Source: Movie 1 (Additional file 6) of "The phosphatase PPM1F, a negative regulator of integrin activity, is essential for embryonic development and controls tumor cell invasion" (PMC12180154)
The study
The authors examine PPM1F, a protein phosphatase already known to act on the integrin β1 adhesion receptor and on the kinase PAK, which affects the actin cytoskeleton. They use mouse embryos, fibroblasts and human tumour cell lines with or without PPM1F and test how cells attach, move and invade.

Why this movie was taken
It is the wildtype reference, paired with a second movie of PPM1F-knockout cells. Human A172 glioblastoma cells were serum-starved, detached, held in suspension for 45 min, then seeded on a dish coated with 2 µg/ml of a fibronectin fragment (FNIII9-11), an integrin ligand. Imaging is live holotomographic microscopy: no fluorescent marker, grey contrast arises from differences in refractive index; images were sharpened and contrast-adjusted. Single panel with black side bars. One image every 4 min for 2 h 16 min, beginning 30 min after seeding, so 00:00 on the clock (hh:mm) is about 30 min after seeding. No scale bar is given.

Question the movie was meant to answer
What do the shape, area, edges and position of wildtype A172 cells do over time on this surface?

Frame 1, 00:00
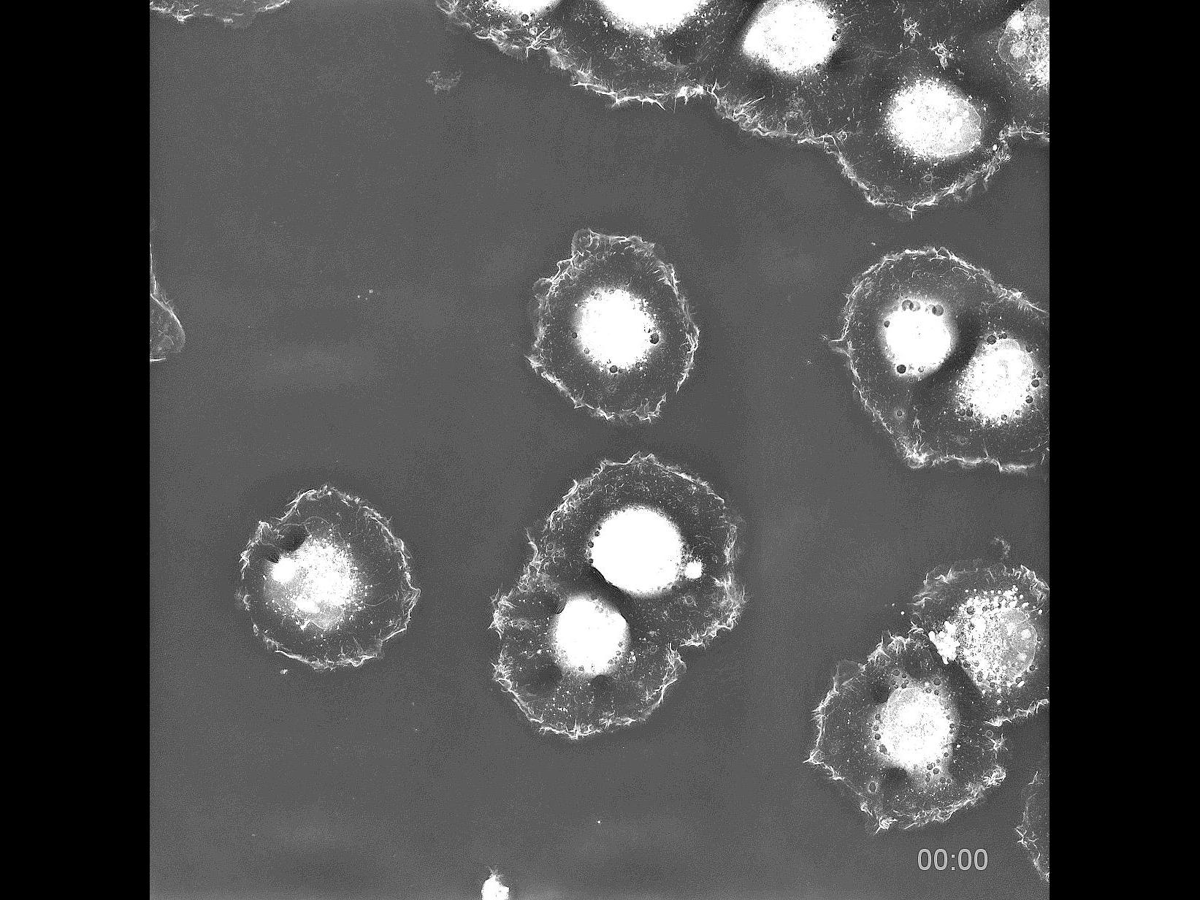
These A172 glioblastoma cells are well into integrin-driven spreading: about 30 min after seeding, most have flattened into near-circular discs with no obvious front or rear. The fibronectin fragment carries the RGD and synergy sites that α5β1 integrin recognises. In adherent cells generally, bound integrins recruit talin and kindlin, link to actin and signal through FAK, Src and Rac, so that Arp2/3-driven polymerisation pushes a lamellipodium outward, while myosin contraction later helps break the symmetry. PPM1F is known to act on integrin β1 and on PAK, so it could influence both the grip and the actin machinery; these wildtype cells set the reference for how spreading, edge activity and migration run with it present.

Refractive index reports local dry mass, so the thick nuclear and perinuclear region saturates while the thin surrounding lamella stays dark. Nearly the whole perimeter of each cell carries short, bright, frilly folds and spikes, probably actin-rich ruffles and small filopodia or retraction fibres, suggesting that protrusion is active in all directions. Round, low-index vesicles sit around several cell bodies, possibly macropinosomes or other fluid-filled vacuoles. Some cells are isolated, and others already touch in pairs or a larger group, where contact may limit spreading. Whether the edges are advancing or the cells will polarise, one frame cannot show.

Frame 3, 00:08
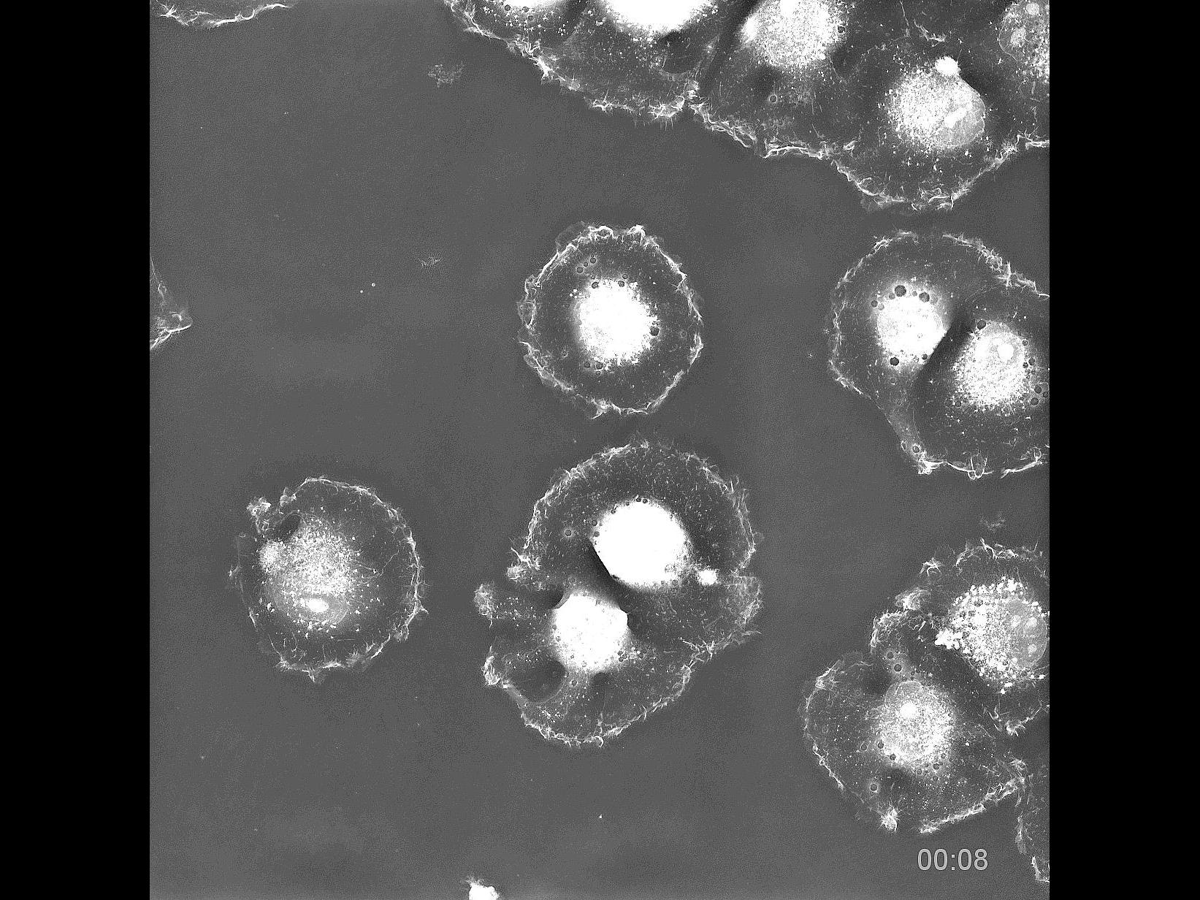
The cells are still spreading outward in all directions, and their bodies are thinning as they do so. Both isolated cells gain roughly a tenth in diameter along at least one axis with little displacement of the cell body. In the upper one, faint, smooth sheets first extend beyond the frilled rim, and the ruffled edge then lies farther out. This fits Rac/Arp2/3-driven lamellipodia that advance, adhere to the fibronectin fragment and fold back into ruffles, though neither the adhesions nor the molecules are visible here. In several cells the saturated centre gives way to granular cytoplasm and a discernible nucleus with dense bodies, probably nucleoli, as expected when a rounded cell flattens.

Symmetry is starting to break locally. The lower cell of the central pair develops deep notches between remaining protrusions on its free flank, while in the right-hand pair the border curves inward to a ruffled corner. Local retraction under myosin tension between firmer adhesions is a plausible cause; no cell yet shows sustained directional migration.

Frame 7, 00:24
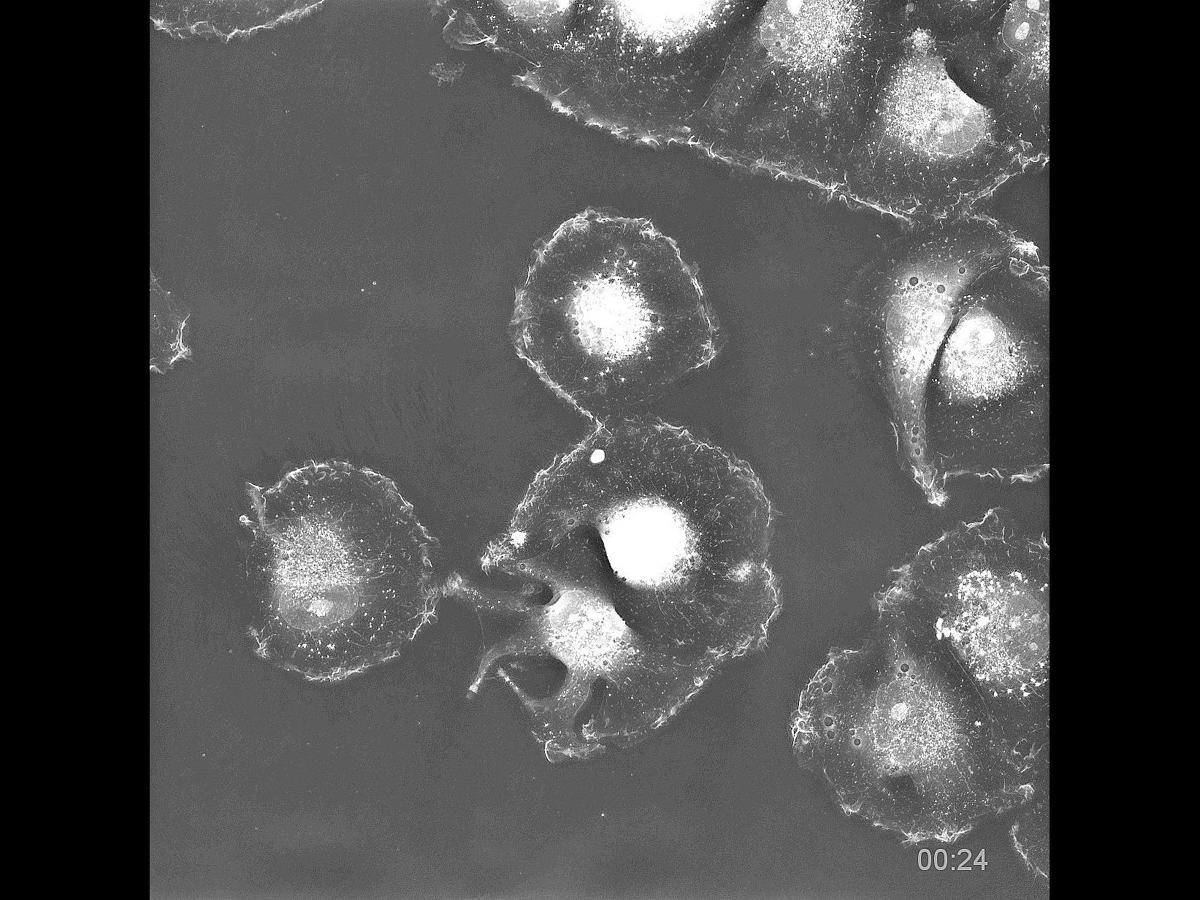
The A172 cells are moving from uniform spreading into polarisation, and each is doing it in its own way. The left cell of the right-hand pair changes most: its body stretches into a crescent along its neighbour and its tail lengthens and narrows, while the ruffles fade from its free flank, leaving a faint, smooth lamella. That sheet probably lies flatter on the substrate with fewer dorsal folds, and its margin slips slightly inward past fixed specks on the substrate, so here the loss of ruffles goes with withdrawal rather than advance. The leftmost isolated cell becomes D-shaped, with ruffling concentrated on its convex side.

In the lower central cell, the notches widen into bays between thin arms, consistent with contraction between persistent adhesions; one arm extends to, or very near, the leftmost cell. The upper isolated cell turns angular and meets the central pair through a tapered corner.

The upper group's scalloped margin advances, filling its notches into a nearly straight front that meets the right-hand pair. Tension in a peripheral actin bundle could help straighten it, but actin is unlabelled.

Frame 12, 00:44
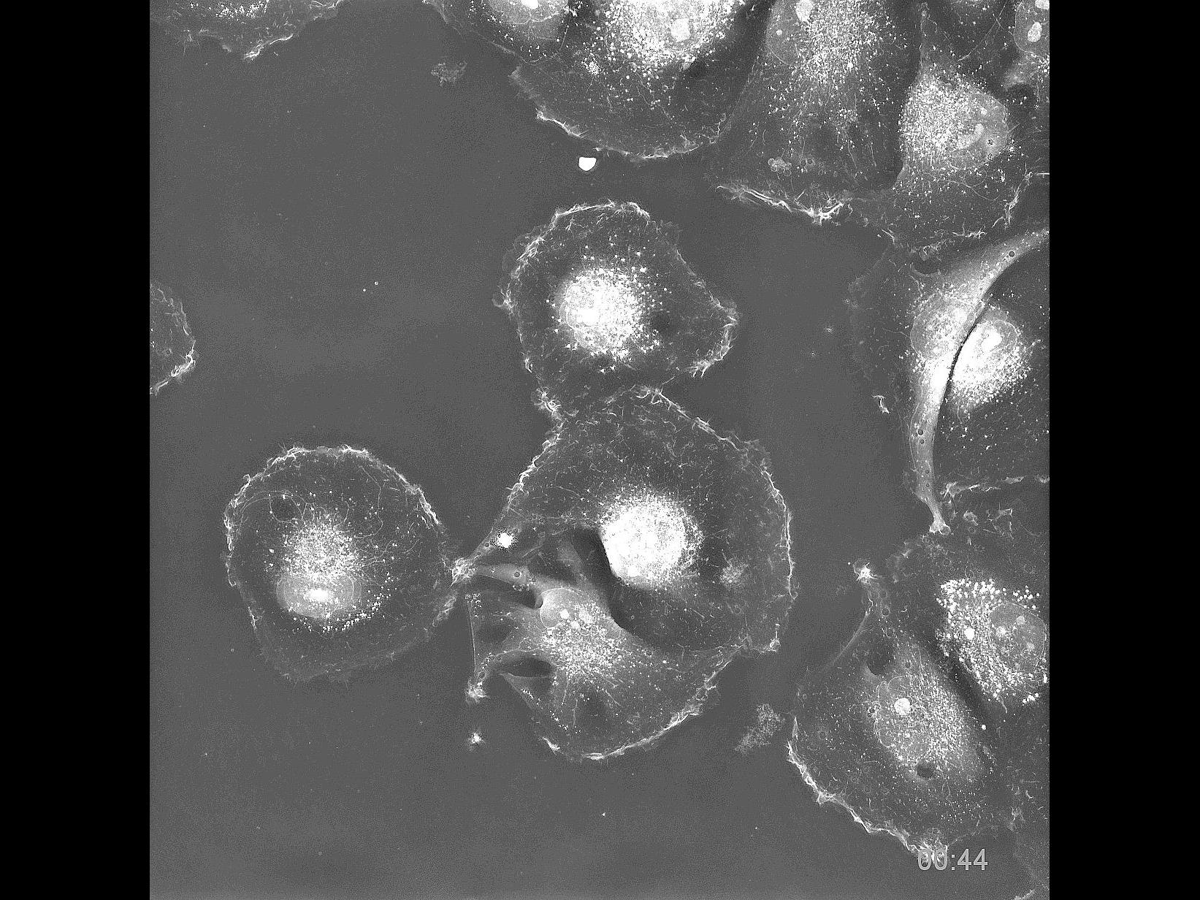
The A172 cells now rely less on all-round spreading and more on local protrusion, but polarity is still unstable. The leftmost cell has rebuilt an edge along its flat side and returned to a broad disc, so the D-shape I noted was a transient state. The upper isolated cell instead pushes out a blunt, ruffled nose between smoother flanks, perhaps an early front.

The crescent cell's body and tail keep narrowing. Its body edge draws back strongly while the margin of the smooth lamella slips inward much less, so contraction is reshaping that flank, yet the ruffled tail tip still extends, by roughly a seventh of the width of an isolated cell. In the lower central cell, thin lamella partly fills the bays and spans the arms, showing that the earlier retractions are reversible.

The upper group's straight front splits into lobes with a cleft between cells, as each edge advances separately, arguing against one shared cable. In the lower right, vacuoles first lie closer to the nucleus and then mostly disappear, consistent with macropinosomes moving inward and shrinking or fusing, as that cell draws out a narrow process opposite its ruffled margin.

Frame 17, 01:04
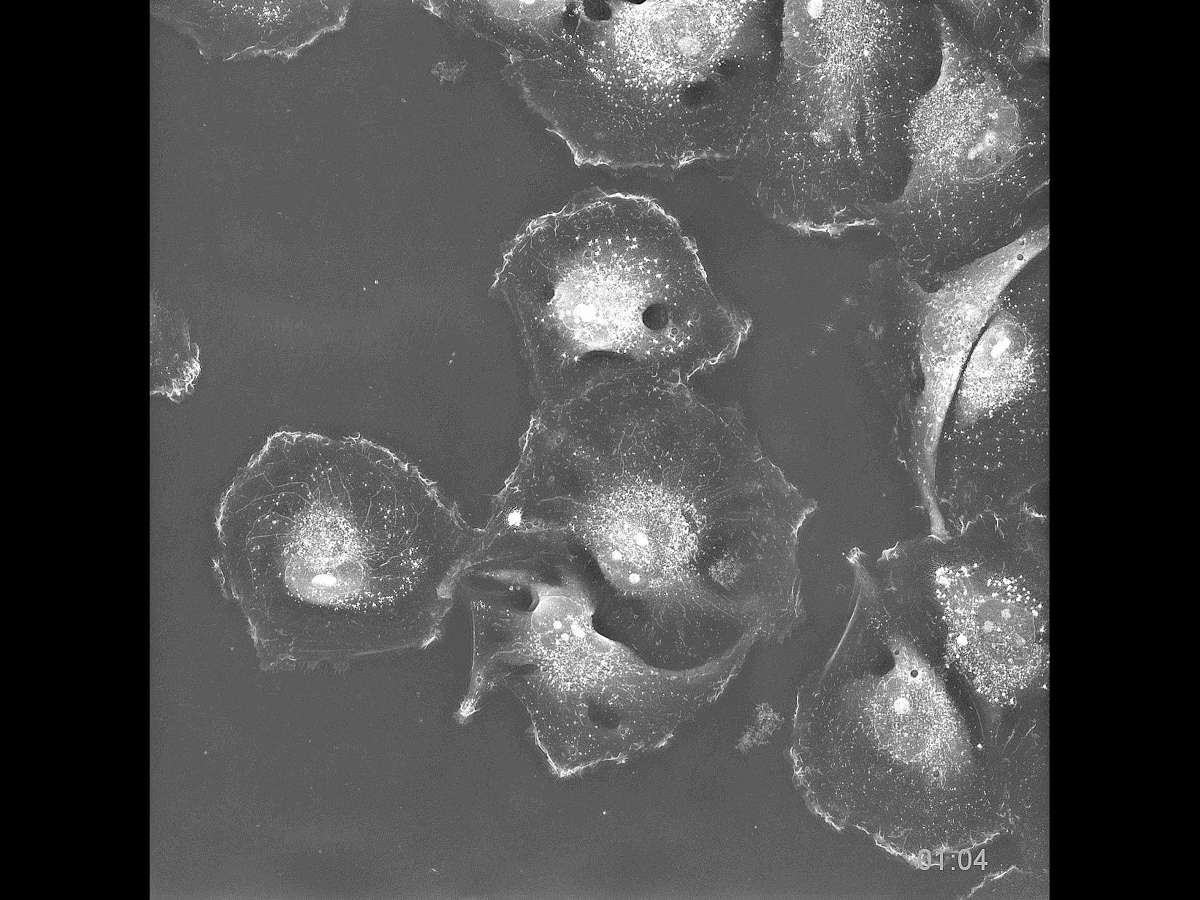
The A172 cells are trading their rounded outlines for anchored corners joined by straighter or concave edges, as if contraction now competes with protrusion. The upper isolated cell loses ruffles along one flank, which bows inward as its contact with the central pair broadens; its nose sharpens but advances little. The leftmost cell turns polygonal, and its tapered contact with the central pair also widens. Tension between persistent adhesions could explain these shapes, though neither is visible directly.

The larger central cell keeps flattening, its saturated centre resolving into granular cytoplasm and a nucleus with probable nucleoli. The lower-right cell is the most clearly polarised, with a narrow rear process opposite a broad ruffled front, yet its nucleus barely moves. The crescent cell's faint lamella, slipping inward only slowly until now, clearly withdraws toward the body while its tail tip holds. A dark, sharply rounded compartment enlarges beside the upper cell's nucleus, probably a fluid-filled vacuole.

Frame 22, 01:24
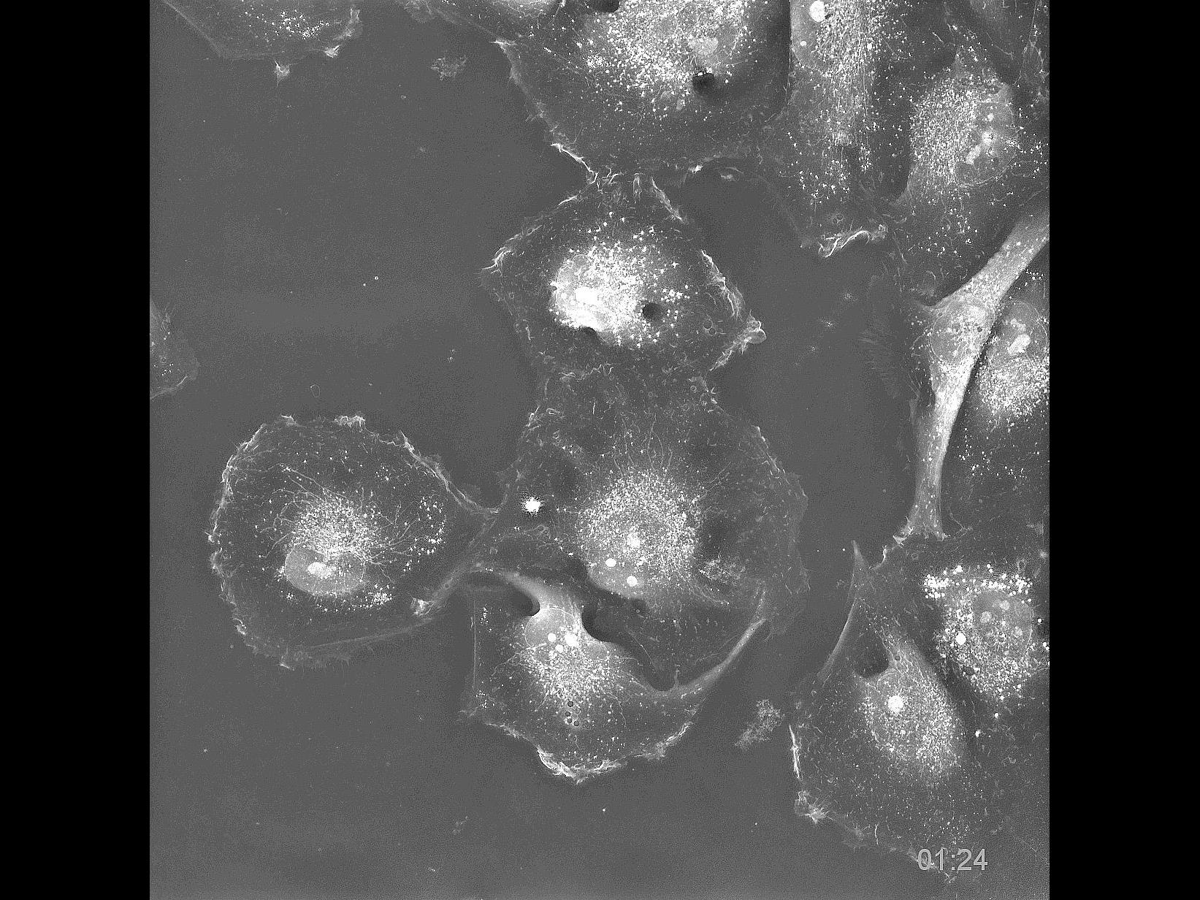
The A172 cells keep swapping edge identity, protruding where they had been retracting, so polarity remains local and reversible. The crescent cell shows it best: its narrow tail tip first ruffles, then broadens into a small splayed foot as the shaft thickens and the body becomes spindle-shaped. The tail is therefore no simple anchored rear, because its tip can protrude. Faint streaks beside the body, where its lamella withdrew, are probably retraction fibres.

The upper isolated cell draws its rounded top into a peak that reaches the upper group, ruffling where they meet; its nose creeps only slightly outward. The enlarged vacuole beside its nucleus shrinks, consistent with fluid loss or fusion. In the lower central cell, lamella fills the bay behind a spike-like arm, while the opposite arm thins, suggesting protrusion on one side and tension on the other.

The lower-right cell loses most frontal ruffles while its nucleus hardly moves, weakening my reading of it as clearly polarised.

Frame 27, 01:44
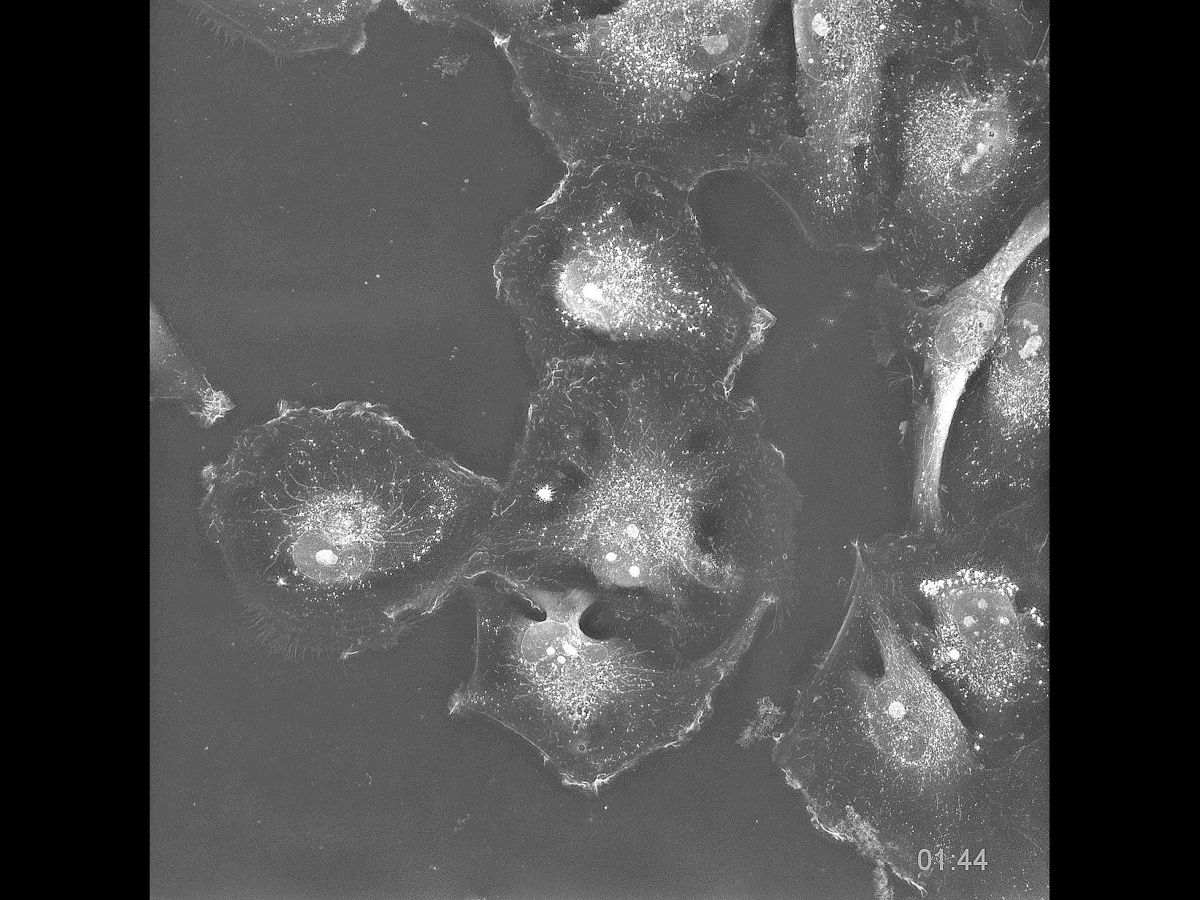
The A172 cells still reassign their edges one by one, but the clearest directed movement comes from a cell at the left border of the field. It starts as a low lamella, forms a ruffled tip and then draws into a tapered process that advances steadily toward the leftmost cell. That neighbour keeps ruffling along its upper margin, while its lower margin turns faint and finely striated, probably with retraction fibres or small filopodia, suggesting protrusion is becoming one-sided. The lower-right cell regains ruffles along its front, which edges outward again, so its earlier quiet spell was transient.

The crescent cell's splayed foot collapses to a compact tip, spreads again and then loses its ruffles, so the tail tip alternates between protrusion and withdrawal.

The upper isolated cell's peak widens into a broad contact with the upper group, and its nucleus becomes distinct as it flattens. Its large perinuclear vacuole disappears and one in the upper group shrinks to a trace, fitting fluid loss or fusion. Meanwhile small round vesicles keep appearing just behind its ruffled nose and lie closer to the nucleus minutes later, as newly formed macropinosomes would. The lower central cell's free edge straightens between ruffled corners, consistent with tension between adhesions.

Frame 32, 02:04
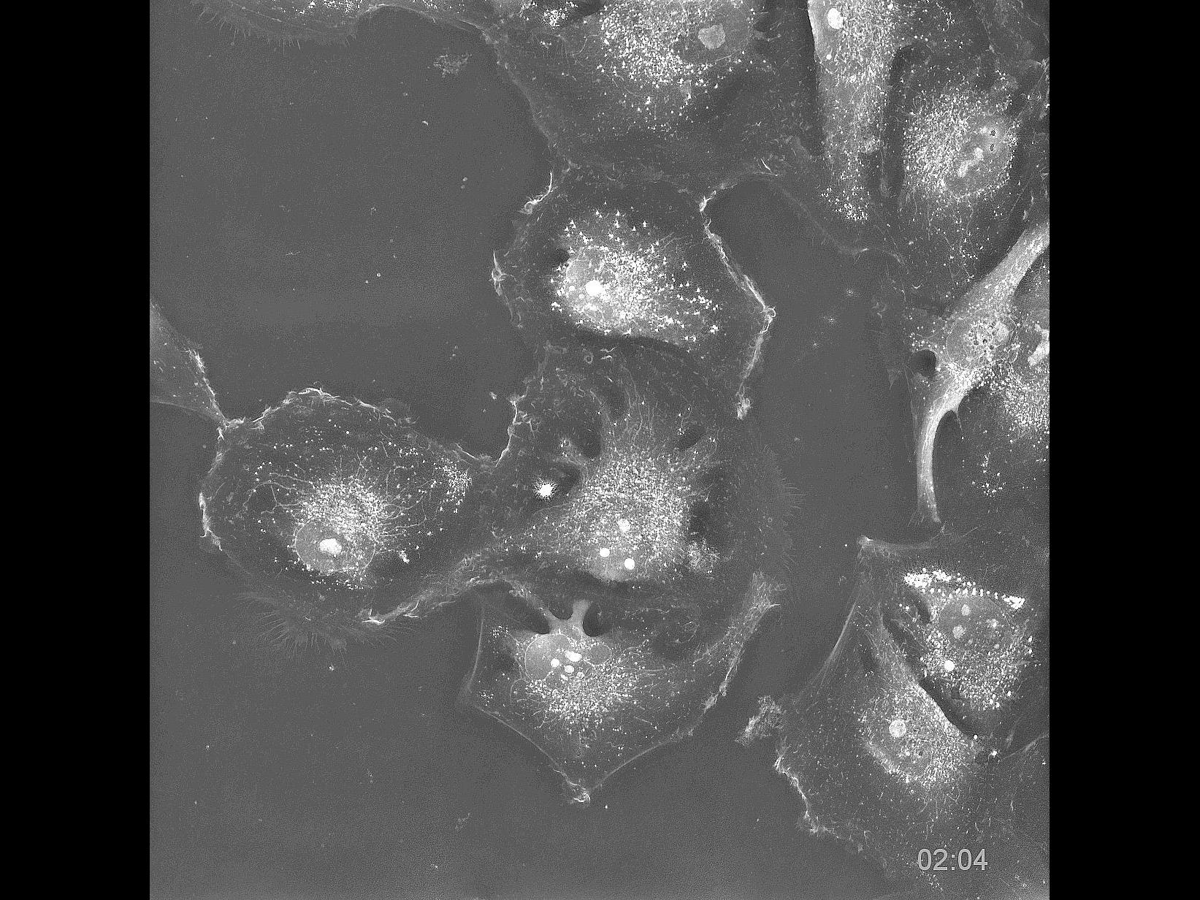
The A172 cells now confine protrusion to shorter stretches of edge while tension reshapes the rest. The left-border cell's process closes the last gap and touches the leftmost cell by about 02:00. Its ruffled tip has already shrunk to a small tuft by 01:56, before they meet, and just after contact fresh ruffles flare briefly along its upper flank. This order does not suggest that contact quenched the tip.

The lower-right cell's nucleus, nearly still until now, starts moving toward the ruffled front, by about a tenth of the width of an isolated cell, while its rear process stays drawn out behind; its polarity is beginning to carry the cell body.

The upper isolated cell's pointed nose broadens into a long ruffled edge as neighbouring margin joins in, so the front widens more than it advances. In contrast, the larger central cell's free side loses ruffles and gains a fringe of fine spikes, as does the leftmost cell's lower margin. These are probably retraction fibres, though filopodia remain possible. The lower central cell's left corner also quietens, while its lower tip stays ruffled.

The crescent cell's tail thins and curves, and a dark pocket opens beside its nucleus, either a vacuole or thin lamella between thicker strands.

